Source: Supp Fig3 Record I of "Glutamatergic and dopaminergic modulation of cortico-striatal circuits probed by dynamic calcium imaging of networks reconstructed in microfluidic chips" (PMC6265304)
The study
The authors grow embryonic (E14) mouse cortical and striatal neurons in separate chambers of a microfluidic chip, so that cortical axons grow through narrow one-way channels onto striatal neurons. They test how glutamate and dopamine receptor drugs affect network activity.

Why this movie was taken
The text cites Records H and I for striatal perfusion of dopamine with raclopride, a D2/D3 receptor antagonist, in networks whose cortical chamber receives bicuculline, 4-AP and nimodipine. How H and I differ (before/after drug, or chamber) is not stated; which chamber this crop shows is unsure. Cells about 18-19 days in culture are loaded with Fluo4-AM (brighter when calcium rises), imaged by epifluorescence at 5X, one frame per 500 ms; whether the file keeps every frame is not stated. The display looks like false colour (dark blue low, yellow-white high). Single panel; no clock or scale bar is visible.

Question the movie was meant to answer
How does calcium signal vary over time in individual cells, and how are the cells' signals related in time?

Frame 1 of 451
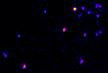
These are embryonic mouse neurons, matured for nearly three weeks in a chip where cortical axons cross one-way channels and release glutamate onto striatal cells. When a neuron fires, voltage-gated calcium channels and NMDA receptors let calcium in and Fluo-4 brightens; pumps and exchangers then clear it over seconds, so the dye reports bursts better than single spikes.

In the cortical chamber, bicuculline blocks GABA-A inhibition and 4-AP blocks potassium channels, both promoting synchronous bursting, while nimodipine blocks L-type calcium channels. In the striatal chamber, dopamine given with the D2/D3 antagonist raclopride should bias signalling toward D1-class receptors, which in other preparations often raise the excitability of striatal projection neurons. Whether drug is already present, and which chamber this is, remain uncertain.

At this moment the cells are not uniformly active: one soma has by far the strongest Fluo-4 signal, two others are intermediate, and roughly a dozen, several clustered near the brightest, are dim. The brightest may be in a calcium transient, but heavy dye loading or a chronically calcium-loaded, unhealthy cell would look the same. Axons and dendrites are not resolved, so connections must be inferred from timing: shared input should make cells brighten together, independent firing should not.

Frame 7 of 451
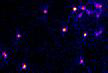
The network enters a synchronous burst: after three quiet frames, Fluo-4 signal rises in every cell at frame 4 and is still climbing in most at frame 7, about 1.5 s later if every frame was kept. Calcium probably accumulates because repeated spikes and NMDA-receptor current outpace clearance.

The cells share an onset but not a time course. One soma below the upper cluster covers most of its rise in two frames (4 to 5), whereas most of the cluster and the central soma climb steadily. The far-side cells start at the same frame and simply build up more slowly. The lower outer soma of the cluster hardly joins, gaining little by frame 7. Synaptic delays of milliseconds are too short to order at this frame rate.

These unequal gains argue against a lamp change. Diffuse signal around the cluster also rises, perhaps from unresolved neurites or out-of-focus cells. The initially brightest soma brightens further, so heavy dye loading or chronic calcium overload alone no longer explains it. Shared excitatory input is likely, but its source is not visible.

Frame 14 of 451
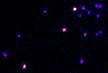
The burst ends across the network: Fluo-4 signal peaks in most cells around frame 9, is falling by frame 11 and is low again by frame 14, about 2.5 s after the peak if every frame was kept. Firing has probably stopped or slowed, perhaps through synaptic depression and calcium-activated potassium currents, so that membrane pumps, sodium-calcium exchange and uptake into the ER outpace entry. Much of the diffuse signal around the upper cluster is gone by frame 11, while its somata are still fading, as expected if thin neurites clear calcium faster; less out-of-focus light would look similar.

Recovery is less uniform than onset. The soma below the cluster starts to fall with its neighbours but lags them by a frame or two, with its steepest loss from frame 12 to 14. The initially brightest, central and lower-left somata remain bright. They may fire longer, clear calcium slowly or carry more dye; display clipping could also hide the brightest cell's decline. A shared burst therefore does not impose one decay time.

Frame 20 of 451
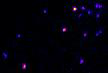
The network is in a quiet recovery phase: over these six frames, about 3 s if every frame was kept, no cell shows a clear new rise in Fluo-4 signal, and most cells in the upper cluster and on the far side stay near their low level. In other bursting cultures, such pauses reflect vesicle pools refilling and slow potassium currents fading; either could be holding off the next burst here.

The remaining change is slow calcium clearance in a few somata. The soma below the cluster finishes its drop by about frame 16 and then levels off, whereas the brightest, lower-left and central somata all decline gradually through frame 20, the last two losing well over half of their burst gain. Their smooth decline, without rebounds, fits slow extrusion, dye buffering or calcium released back from mitochondria better than repeated bursts, though waning low-rate firing is possible. All three recover, which weakens the chronic-overload explanation further and shows that the central soma is a slow but full participant.

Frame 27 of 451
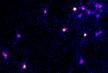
The network fires a second synchronous burst. Fluo-4 signal stays low through frame 24, begins to rise in most cells at frame 25 and is clearly up everywhere by frame 26. Onset is 21 frames after the first, roughly 10 s if every frame was kept. Recurrence fits a network that recovers from synaptic depression and slow potassium currents, then reignites through recurrent excitation or shared cortical input; two bursts cannot establish a rhythm.

The soma below the cluster again makes the steepest jump, mostly between frames 25 and 26, so its response is probably a stable trait, such as strong input, high excitability or weak calcium buffering. It shares its first frame of rise with the cluster and far-side cells, so steepness is not evidence that it triggers the burst. The central and lower-left somata, which decay slowly, had just returned to their pre-burst levels by frame 24. For them one pause is about the time needed to clear one burst's calcium.

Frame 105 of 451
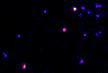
The network keeps firing as a whole, with complete recovery between events. The burst that began at frame 25 clears, and further bursts start at about frames 44, 63 and 87, so pauses of 19, 19 and 24 frames (roughly 10 to 12 s if every frame was kept) separate them. The burst mechanism has not run down, probably because synapses and potassium currents recover each time, and the unequal pauses suggest a threshold reached at variable times rather than a fixed clock. In the last cycle, signal is strongest near frame 93 and largely cleared by 99.

Each cell keeps its own calcium response. The soma below the upper cluster is near maximal by frame 89, while several cluster cells are still climbing, and it falls over about four frames from 95. The lower outer soma instead jumps late and briefly, and it nearly skips the burst at frame 63, as if its input must pass a threshold. The brightest, central and lower-left somata decay over the whole pause, reaching their lowest levels just before frame 87. Shared drive thus sets timing, while firing duration, calcium clearance and dye buffering probably set the decay.

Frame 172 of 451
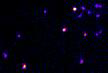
The network fires three more shared bursts, starting at about frames 112, 132 and 157, so neither the excitatory drive nor the recovery process has failed. Intervals of 25, 20 and 25 frames again vary, as expected if each burst starts when a recovering network crosses threshold.

Recruitment strengthens in some cells. The lower-right soma, modest in earlier bursts, now reaches roughly half again its former peak, and the lower outer soma stays up for about five frames instead of two or three. More input, higher excitability or more calcium entry per spike could do this; the drug time is unknown, so none can be chosen. In the last burst, the three far-side cells and the soma below the cluster are already bright at 159, while the lower outer and lower-right somata rise mainly from 160 to 163. Their inputs may be weaker, or their calcium entry may need more sustained firing.

The soma below the cluster outlasts its neighbours, still bright at 169 and partly elevated at 172. The central and lower-left somata no longer clear as far between bursts as they did before frame 112.

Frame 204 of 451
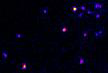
The network completes another shared burst and returns to quiet: Fluo-4 signal begins to rise at frame 179, is high in nearly every cell at 183, and is largely cleared by 193 in all but a few somata. This onset follows the last by 22 frames, again within a variable recovery time.

Neurites now contribute visibly. At 183 a thin process beside the lower-right soma and faint strands in the cluster light up, and they have faded by 188 while that soma is still bright. This supports fast neurite clearance as one source of the diffuse signal.

The soma below the cluster is still partly bright at 193, about 5 s after 183 if every frame was kept, and low by 199. Its response is now clearly longer than in the first bursts, when it fell within about four frames of the peak. The central soma also joins: it rises with the burst from an already raised level and then decays through the whole pause. Slow clearance or prolonged firing, rather than failure to respond, explains its small visible swing, and a silent or non-neuronal cell is unlikely.

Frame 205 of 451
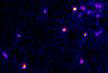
The network ignites again, and this single step, 0.5 s if every frame was kept, catches the onset. The soma below the cluster makes the largest leap, about half of its eventual rise in one frame, while most other cells begin at the same moment with much smaller gains. Rapid spiking with strong calcium influx, or weak buffering, probably explains its steepness; a steeper Fluo-4 rise does not make it the initiator.

Around the upper cluster, the soma beside the brightest one begins to rise, and the two adjacent somata below the cluster's outer edge, the thin strand above them and the diffuse signal brighten together. Thin neurites, with their high surface-to-volume ratio, would be expected to show calcium entry before larger somata fill, though image compression exaggerates the diffuse part in this frame.

Recruitment is broad from the first frame: all three far-side cells already brighten, the edge cell most, and the lower-right soma slightly. Only the central soma, still high from the last burst, hardly changes. The previous burst began at frame 179, giving an interval of about 26 frames.

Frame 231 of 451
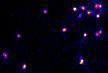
The network finishes one burst, recovers and fires the next. Fluo-4 signal is high in most cells by frame 209, falling by 214, and low at 222 to 225; it rises again at 226 and is strong at 231. The onsets are 21 frames apart, about 10 s if every frame was kept, so recovery still works and varies in duration.

Participation is shifting between cells. The far-side cells peak lower than before, the edge cell and its neighbour most, while the middle cluster soma peaks higher. The soma beside the brightest one clears more slowly and has not returned to its former low level when the new burst begins. The soma below the cluster is also slower, still bright at 218 and only near its low level by 225. Unequal changes argue against a simple loss of dye or light.

At 227 the upper far-side cell has clearly risen while the lower outer soma is still dim; it jumps at 229. This lag hints at slower calcium build-up or weaker early input. The strand between that outer soma and the two adjacent somata below brightens at 227 before the outer soma does, consistent with rapid neurite filling, though compression blurs it.

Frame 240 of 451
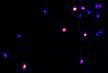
The network leaves the burst and returns toward rest, with calcium clearance now outpacing entry. The diffuse signal around the upper cluster is mostly gone by frames 233 to 234, ahead of the somata, again consistent with fast neurite clearance. The far-side cells, the cluster's outer soma and the two adjacent somata below it fade smoothly, most of their loss complete by about frame 237, steeply at first and then slowly, as expected once spiking stops and pumps and exchangers dominate.

The soma below the cluster starts to decline with them, but far more slowly: by frame 240 it has lost only about a third of its burst gain, when its neighbours have lost nearly all of theirs. Its centre looks constant because it is near the display ceiling, but the soma as a whole fades from about 233. Slow extrusion, strong buffering or waning firing could each produce this. The lower-right soma is intermediate, staying strong to about 234 and then falling steadily. The central and lower-left somata fall only slowly, so much of their signal is not cleared between bursts.

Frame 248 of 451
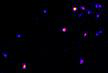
The network stays in recovery, and the last cell with a strong calcium signal finally returns toward rest. The soma below the upper cluster, already fading since about 233, passes half of its burst gain near frame 243 and loses most of the remainder by 247. The final fall is steeper than the earlier decline. Firing that wanes and then stops could do this, but dye saturation and the compressed top of the display also make any decay look slow first and fast later, so a sustained plateau of calcium entry is not required. It spent about 16 frames above half of its burst gain, against about 8 in the first burst, so its response has lengthened; no drug effect can be inferred.

The lower-right soma fades gradually, the central and lower-left somata continue a slow decline, and the far-side cells stay low. The soma beside the brightest levels off slightly above its early resting level. No new burst has begun 22 frames after the last onset, so this interval is no shorter than most earlier ones.

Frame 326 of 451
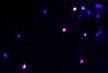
The network fires three more shared bursts, starting at about frames 251, 279 and 306. Intervals of 25, 28 and 27 frames are slightly longer than most before, so the excitatory drive and the recovery process persist with a slower cycle.

Recruitment is again staggered in the last burst: the soma below the cluster, the one beside the brightest and the far-side edge cell are clearly up at 307, while the cluster's outer soma and the two adjacent somata below it jump only by 309 to 310. The recurring lag points to stable differences in input strength, excitability or calcium handling rather than chance.

Recovery is failing to complete in particular cells. The soma beside the brightest starts each burst from a higher level, and at 326 it is still close to its burst level; the lower-right soma's between-burst level also climbs. The soma below the cluster now stays elevated for 17 to 19 frames per burst, about twice its early duration, fading gradually. Other cells still return to rest, so cell-specific continued firing, slower extrusion or changed buffering is more likely than a network-wide change. Without a known drug time, dopamine or raclopride cannot be credited.

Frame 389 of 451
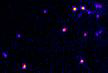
The network fires two more shared bursts, starting at about frames 332 and 361, 29 frames apart. No widespread rise has followed the second by 389, 28 frames later (about 14 s if every frame was kept), so these pauses are the longest so far and the network is taking longer to reach threshold.

Recruitment keeps its order: the soma below the cluster is bright and the far-side cells are partly up at 363, while the middle and outer cluster somata jump at 364 to 365. The middle soma is dim again by 373, probably because firing is brief or clearance fast. The soma below the cluster fades gradually from about 370 and is low by 387.

The soma beside the brightest no longer recovers: after the burst at 332 it never returns even halfway to its early resting level. The lower-right soma loses only part of its burst gain before 389 and ends this pause higher than the previous one. Longer pauses with incomplete clearance in these two cells suggest persistent firing, a lasting calcium entry or weakened extrusion; a drug effect cannot be assigned.

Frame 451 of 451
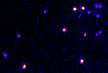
The network ends the movie still firing shared bursts, with onsets at about frames 390, 404 and 430. The gap of 14 frames between the first two is the shortest seen, so threshold can be reached well before full recovery: the soma below the cluster had cleared little when the second began. The next interval is 26 frames.

In the last burst the soma below the cluster and the far-side cells lead at 431, while the outer and middle cluster somata jump only at 434 to 435, and the middle one has lost most of its gain by 438. The soma below the cluster weakens gradually from 438 to 451, and its raised signal at 425 is the tail of the burst begun at 404. The central soma varies only modestly on a raised baseline.

The largest change is in two cells. From about 398 the lower-right soma stays near its burst level and no longer falls between bursts, joining the soma beside the brightest. Either cell is now close to a ceiling of dye or display, so further bursts hardly show. Sustained firing, failed extrusion or early injury could explain it. Shared input thus sets timing while each cell shapes its response; neither drug action nor the driving chamber can be identified.

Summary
These neurons form an excitable network that fires in shared bursts: recurrent or cortical excitation recruits every cell, calcium enters and Fluo-4 brightens, then firing stops and calcium is cleared while excitability recovers. There are 19 bursts in 451 frames, averaging one per 24 frames (12 s if every frame was kept). Intervals were 19 to 26 frames up to the burst at 226, then 25 to 29, except one of 14 between the bursts at 390 and 404. Synaptic depression and slow adaptation are the usual explanation for such pauses, including in bicuculline-treated cortical cultures (PMC3795681); neither was measured here.

The timing stays shared, but calcium handling drifts cell by cell. The soma below the cluster held calcium for about 8 frames in the first bursts and 14 to 19 in most after 179. The soma beside the brightest stopped recovering after about 332 and the lower-right soma after about 398. The central and lower-left somata cleared fully between the first bursts but less after about 112. Far-side cells gave smaller rises after about 200.

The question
The movie answers this partly. Calcium varies as repeated transients over cell-specific, changing baselines, and all cells' signals rise together: with slow drift removed, every pair of somata correlates positively (median about 0.8). Within a burst, cells differ reproducibly. The soma below the cluster and the far-side edge cell rise first, the outer and middle cluster somata jump about 1 to 2 s later, and the central soma follows each burst but clears slowly. Half-second sampling, slow dye and display clipping prevent ordering of spikes or causal connections. Chamber identity and drug timing are unknown, so cortico-striatal coupling and dopamine or raclopride effects cannot be judged.

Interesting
First, the lower outer cluster soma responds late and almost all-or-none: it barely joins bursts near 8 and 68, responds briefly near 30, 49, 93, 396 and 408, and longer from 118 to 367. It may need a threshold level of summed input. Confidence is moderate, because compression could sharpen its steps. Patch recording with graded network stimulation would test it.

Second, the soma below the cluster comes to hold calcium long after its neighbours decay, fading gradually rather than switching off. Waning prolonged firing, NMDA-receptor current or slower extrusion could do this. The lengthening is fairly certain, its mechanism not, because the cell nears the display ceiling. Simultaneous voltage recording, lower-affinity dye and NMDA-receptor block would help.

Third, two somata end almost locked at their burst level. In Record H, which shows the same cells bursting, both still return to low calcium after nearly every burst, so the locked state is not fixed to these cells. Persistent firing, failing clearance, injury or a drug response remain possible. Ratiometric imaging with time-stamped drug and vehicle perfusion, then TTX, would separate these.

